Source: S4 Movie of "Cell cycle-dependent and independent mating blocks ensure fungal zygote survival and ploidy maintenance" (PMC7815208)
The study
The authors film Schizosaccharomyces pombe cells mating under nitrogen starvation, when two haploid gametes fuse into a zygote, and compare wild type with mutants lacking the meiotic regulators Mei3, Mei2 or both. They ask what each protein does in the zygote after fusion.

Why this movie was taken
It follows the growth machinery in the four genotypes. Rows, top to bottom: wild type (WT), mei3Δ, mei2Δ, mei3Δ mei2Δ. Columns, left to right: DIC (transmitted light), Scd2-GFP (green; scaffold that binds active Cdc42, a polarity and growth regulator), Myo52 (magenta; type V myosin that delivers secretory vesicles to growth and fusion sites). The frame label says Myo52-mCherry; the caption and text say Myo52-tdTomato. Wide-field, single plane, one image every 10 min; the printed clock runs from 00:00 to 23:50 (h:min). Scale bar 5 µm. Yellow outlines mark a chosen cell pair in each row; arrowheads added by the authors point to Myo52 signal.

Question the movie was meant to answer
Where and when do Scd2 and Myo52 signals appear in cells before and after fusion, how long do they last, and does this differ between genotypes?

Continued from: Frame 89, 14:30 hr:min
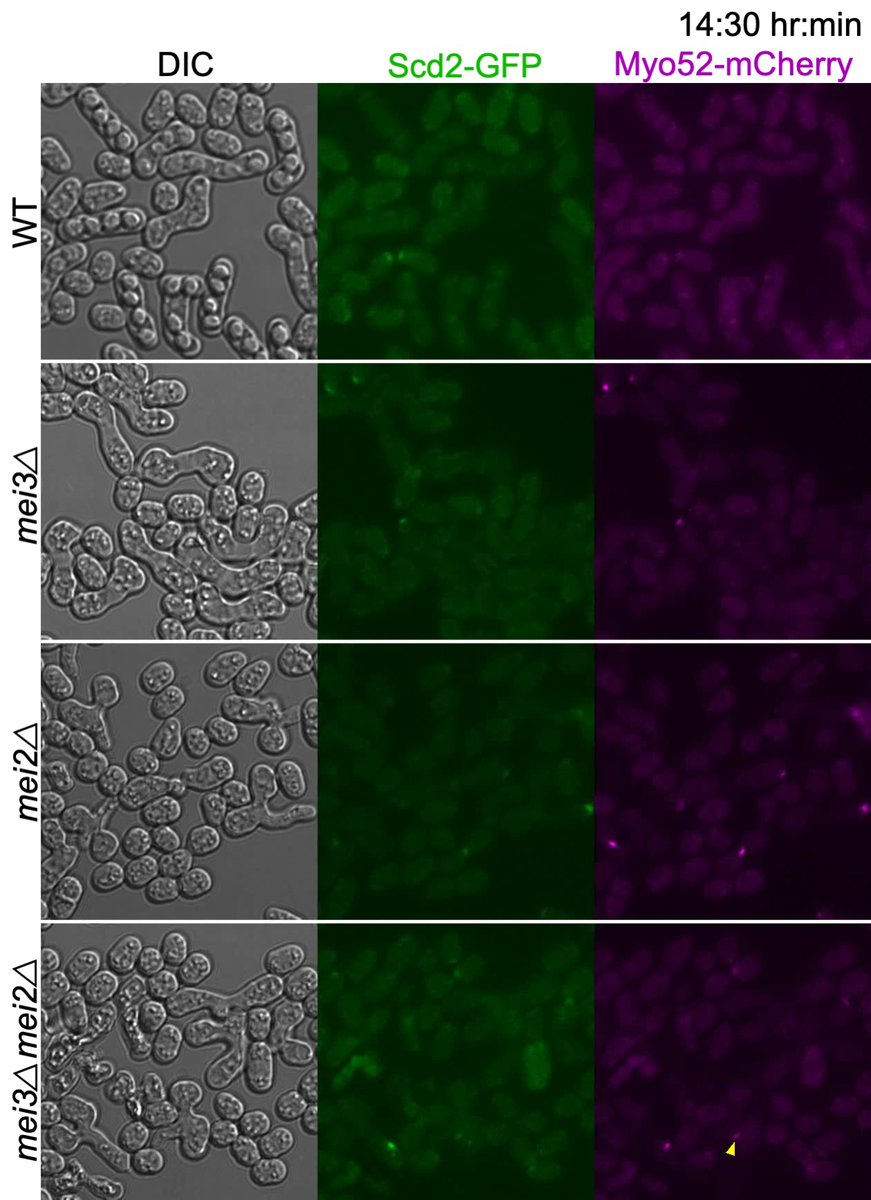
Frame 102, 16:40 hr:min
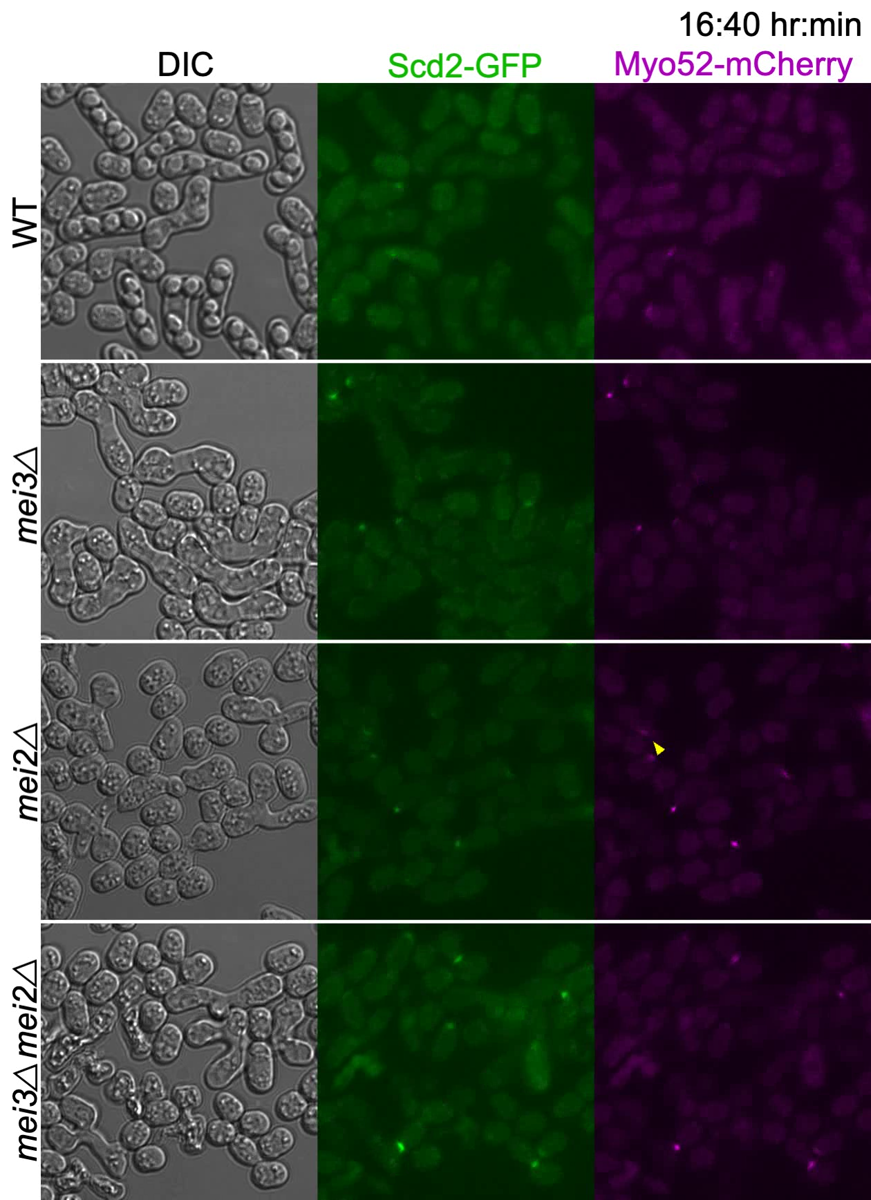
The three mutant zygotes keep repolarising, while a late wild-type pair completes mating and shuts the machinery down. That pair gathers its facing patches into one bright Scd2–Myo52 focus from 15:30. It loses the compact focus between 16:30 and 16:40, leaving only diffuse Scd2 as the cells become one elongated body, probably by fusion. Wild type can therefore still build and dismantle a focus more than 16 h into the movie.

The marked mei3Δ zygote shows compact Scd2 with weak Myo52 at one end, on and off from 14:50 to 16:20, then loses it without visible growth. Two of its neighbours go further: facing zygotes place a site at the ends turned toward each other, and one swells there into a blunt lobe. Without Mei3, zygotes can thus polarise toward another cell and probably grow, only more slowly.

The marked mei2Δ zygote has faint Myo52 at a cortical site at 16:40. A neighbour that already bears one tube pushes out a second projection, and a necked mei2Δ zygote collapses between 15:00 and 15:40.

The marked double-mutant zygote strengthens its second site up to 15:20, then is shrunken and granular by 15:40. It has probably lysed while the focus was active, perhaps because renewed wall digestion met no partner, although starvation or imaging stress could contribute. Another double-mutant focus near a tube tip persists throughout.

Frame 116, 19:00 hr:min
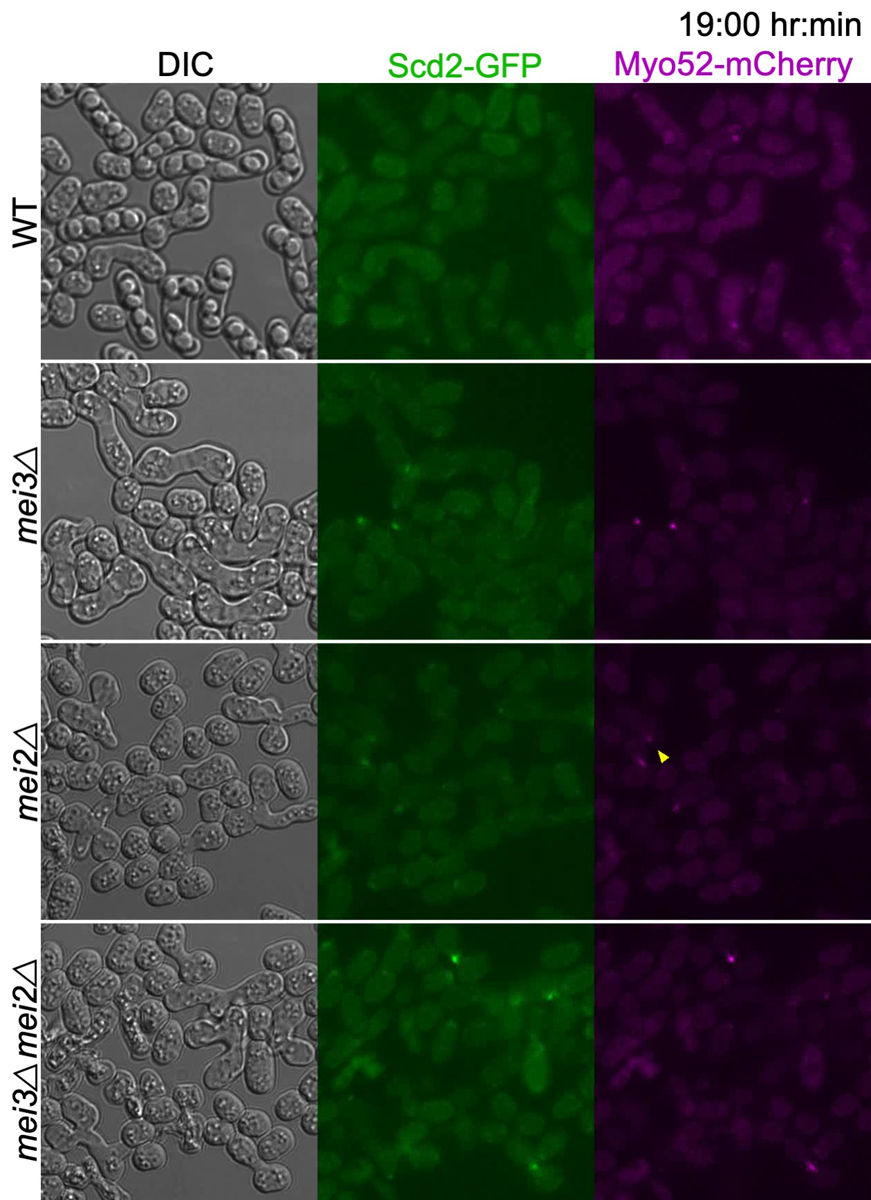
The zygotes lacking Mei3 or Mei2 still hold or reopen polarity sites, while late wild-type zygotes proceed quietly. The marked mei3Δ zygote rebuilds a Scd2–Myo52 focus at one end by 17:00. The focus dips between 17:20 and 17:40, recovers by 17:50 and loses clear Myo52 by 18:40, leaving faint Scd2 and no obvious outgrowth. Nearby, the two facing mei3Δ zygotes keep both proteins at the ends turned toward each other, and one extends a rounded lobe behind its focus. Loss of Mei3 therefore allows sustained sites and slow growth in some zygotes.

In mei2Δ, the marked site flickers out at 17:00, then returns by 17:40. A second focus lies at the contact between two unfused cells beside it, probably a mating site. The marked zygote may be responding to pheromone from them.

The wild-type pair that lost its focus by 16:40 does not rebuild one, and an earlier smooth zygote now contains rounded spores.

In the double mutant, two late mating pairs with long-lived contact foci open necks, one by about 18:20 and the other by 19:00, yet both foci remain bright. The marked pair behaved the same way earlier, so failure to clear the focus promptly after fusion recurs in this genotype. The marked zygote remains collapsed.

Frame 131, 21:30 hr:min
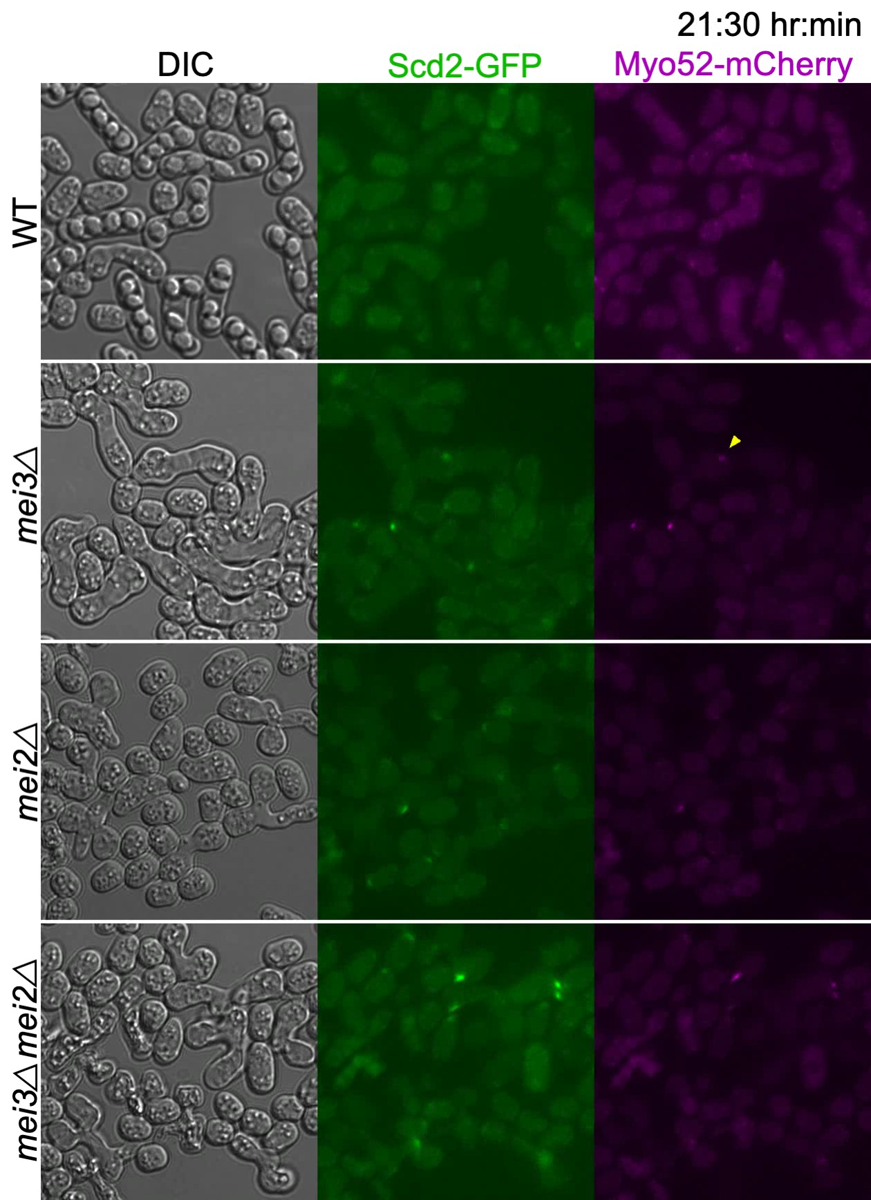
The mutant zygotes keep spending polarity on new sites, while wild-type asci and the late zygote stay quiet. The marked mei3Δ zygote, which had faint Scd2 at one end at 19:00, shows no clear Myo52 focus for most of the interval. At 21:30 a Scd2 patch with Myo52 sits on its flank instead. Its Cdc42 sites are therefore not tied to one pole. Its two neighbours still aim Scd2 at each other across the gap between them, Myo52 present but intermittent, and do not join.

In mei2Δ, the contact focus of the pair beside the marked zygote brightens between 19:30 and 20:10, then fades by about 21:00 as the two cells take on one necked outline, probably by fusion. The marked site flickers at 19:30 and 20:10 and is lost by 20:40.

One newly joined double-mutant zygote clears its focus by 19:50, then rebuilds Scd2 and Myo52 near its neck at 20:30. A bulge follows there and one lobe shrinks by 21:30. The other keeps its focus throughout, shifting it away from the neck toward an adjacent zygote, where a smaller facing Scd2 patch appears. Renewed polarity thus follows fusion within an hour or so even this late. Elsewhere, paired double-mutant Scd2 patches strengthen, with weaker Myo52.

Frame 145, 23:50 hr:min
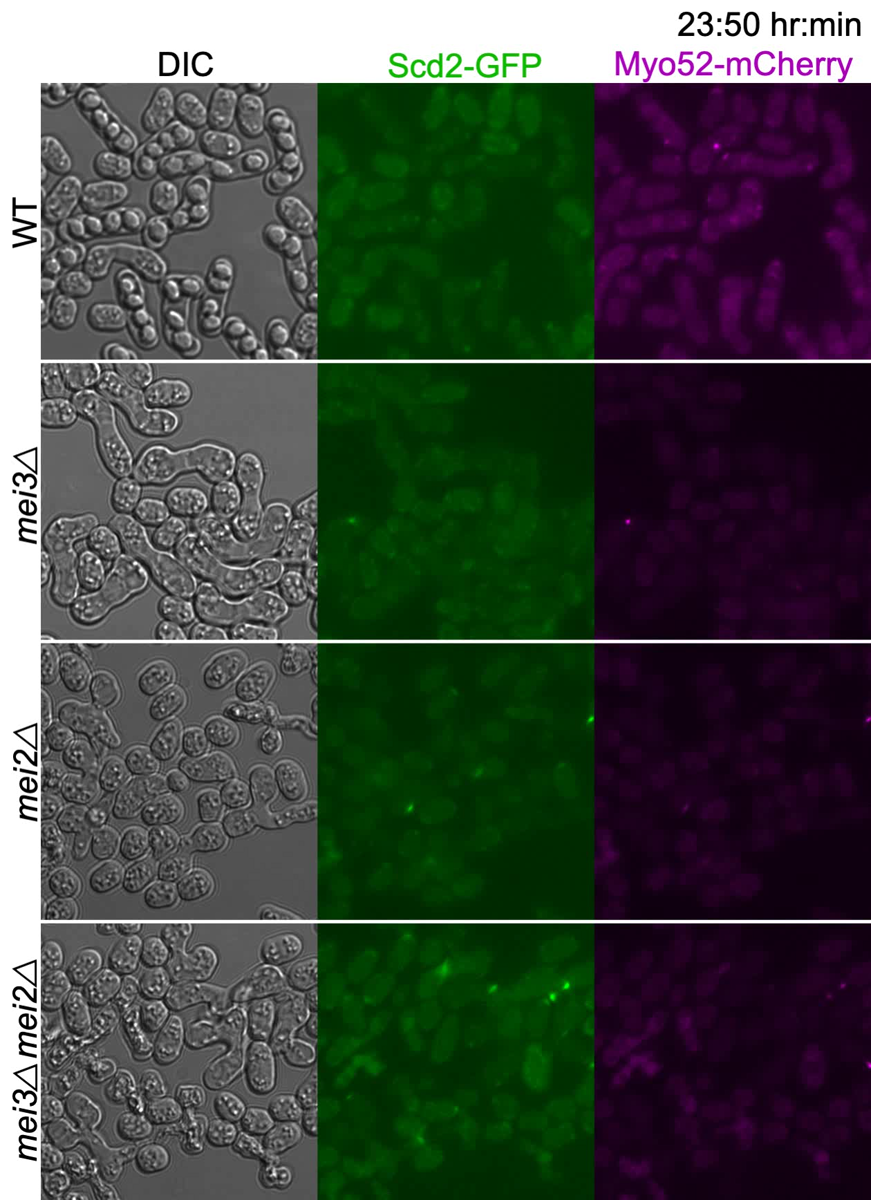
The experiment ends with the mutants still cycling through Cdc42 sites and the wild-type asci quiet. The marked mei3Δ zygote keeps its flank site for about 70 min: Myo52 dims at 22:10 to 22:20, returns at 22:30 to 22:40 and is faint by 23:00, with Scd2 lingering and no outgrowth. Of its two facing neighbours, one still holds both proteins on its lobe at 23:50, nearly eight hours after that site formed.

In mei2Δ, one cell keeps a Scd2–Myo52 site that dips around 23:00 and recovers. A branched mei2Δ zygote with a long tube had Scd2 at one end until about 22:00, turns granular by 22:20 and then shrinks, probably by lysis.

In the double mutant, the zygote that rebuilt a focus near its neck collapses by 21:50, probably another lysis at an active site. Its late-mating counterpart loses strong Myo52 by 21:50, and Scd2 re-forms on its flank with little Myo52, so Cdc42 activity no longer recruits much vesicle traffic there. Another pair keeps two distinct Scd2 patches with weak Myo52, probably still seeking a stable contact.

Wild-type cells gain small Myo52 spots without a matching compact Scd2 patch, and the late zygote stays unpolarised. Overall, post-fusion quiet probably requires both Mei3 and Mei2. Outgrowth is fastest and lysis commonest when Mei2 is missing, but mei3Δ zygotes can also hold sites and grow.

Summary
Under nitrogen starvation, haploid cells concentrate active Cdc42, reported by Scd2, at the contact with a partner. Myo52 delivers vesicles there, probably including wall-digesting enzymes. In all four genotypes, contact foci formed and the cells became continuous bodies. Dismantling began with Scd2: it was gone by 01:50 in the outlined wild-type pair and 02:20 in mei3Δ, while Myo52 dispersed 10–30 min later. The mei2Δ pair cleared both by 03:50. The double mutant opened its neck at about 03:20, but its focus only dipped and slid onto a flank.

The genotypes then diverged. Wild-type zygotes stayed without strong foci and many contained spores by 11:30, while late gametes could still mate at about 16:30. No mutant spores were evident. The outlined mei3Δ zygote made short-lived sites without clear growth, but two neighbours held facing sites for hours and one grew a lobe. In mei2Δ and the double mutant, persistent foci led projections, clear by 08:30, and were later abandoned or moved. Many double-mutant and some mei2Δ cells collapsed, probably by lysis. Polarity therefore restarts in zygotes lacking this pathway, probably under continued pheromone signalling.

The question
Largely answered in kind, not in number. Before fusion, Scd2 and Myo52 gather at the contact in every genotype, so neither Mei3 nor Mei2 is needed to build the focus. After fusion, wild-type zygotes lose it and stay quiet (02:20–23:50). Outlined mei3Δ sites start about an hour after the focus disperses and usually last tens of minutes, up to over an hour, at either end or the flank; one neighbour's site lasted nearly eight hours. The mei2Δ focus returns about 1.5 h after fusion and lasts about five hours (05:10–10:10). The marked double-mutant focus is never visibly lost at fusion and leads a projection until 13:00; two late pairs also open their necks with foci still bright (18:20–19:00), though another double-mutant pair cleared its focus (13:00). The ranking among mutants is tentative: few zygotes, asynchronous mating, one focal plane and no fusion marker.

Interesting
1. Double-mutant collapse follows active foci. Zygotes carried a focus within 20 min of collapse (06:00, 06:40, 15:20), and a late one collapsed after rebuilding its focus (21:50). Post-fusion quiet may protect zygotes from digesting wall without a partner. In other work, a Fus1 that cannot focus secretion causes lysis during attempted fusion (PMC9671092). Moderately sure; starvation or light could contribute. Test by scoring focus-to-collapse intervals with a viability dye, and by removing fusion glucanases.

2. Outgrowth is fast without Mei2 (roughly 0.8 µm/h at the marked tips) but slow or absent in mei3Δ. Mei2 may partly restrain polarity without Mei3. Low to moderate confidence. Test by scoring many zygotes timed with a cytoplasmic-mixing marker, and by restoring Mei2 to double-mutant zygotes only after fusion.

3. Scd2 leaves the fusion site before Myo52 in the outlined wild-type and mei3Δ pairs and a second wild-type pair (07:30 against 07:50). Loss of Cdc42 activity may be what lets the actin focus fall apart. Moderate confidence; the dimmer marker would also seem to vanish first. Test with faster imaging, swapped fluorophores, an active-Cdc42 probe and Fus1.

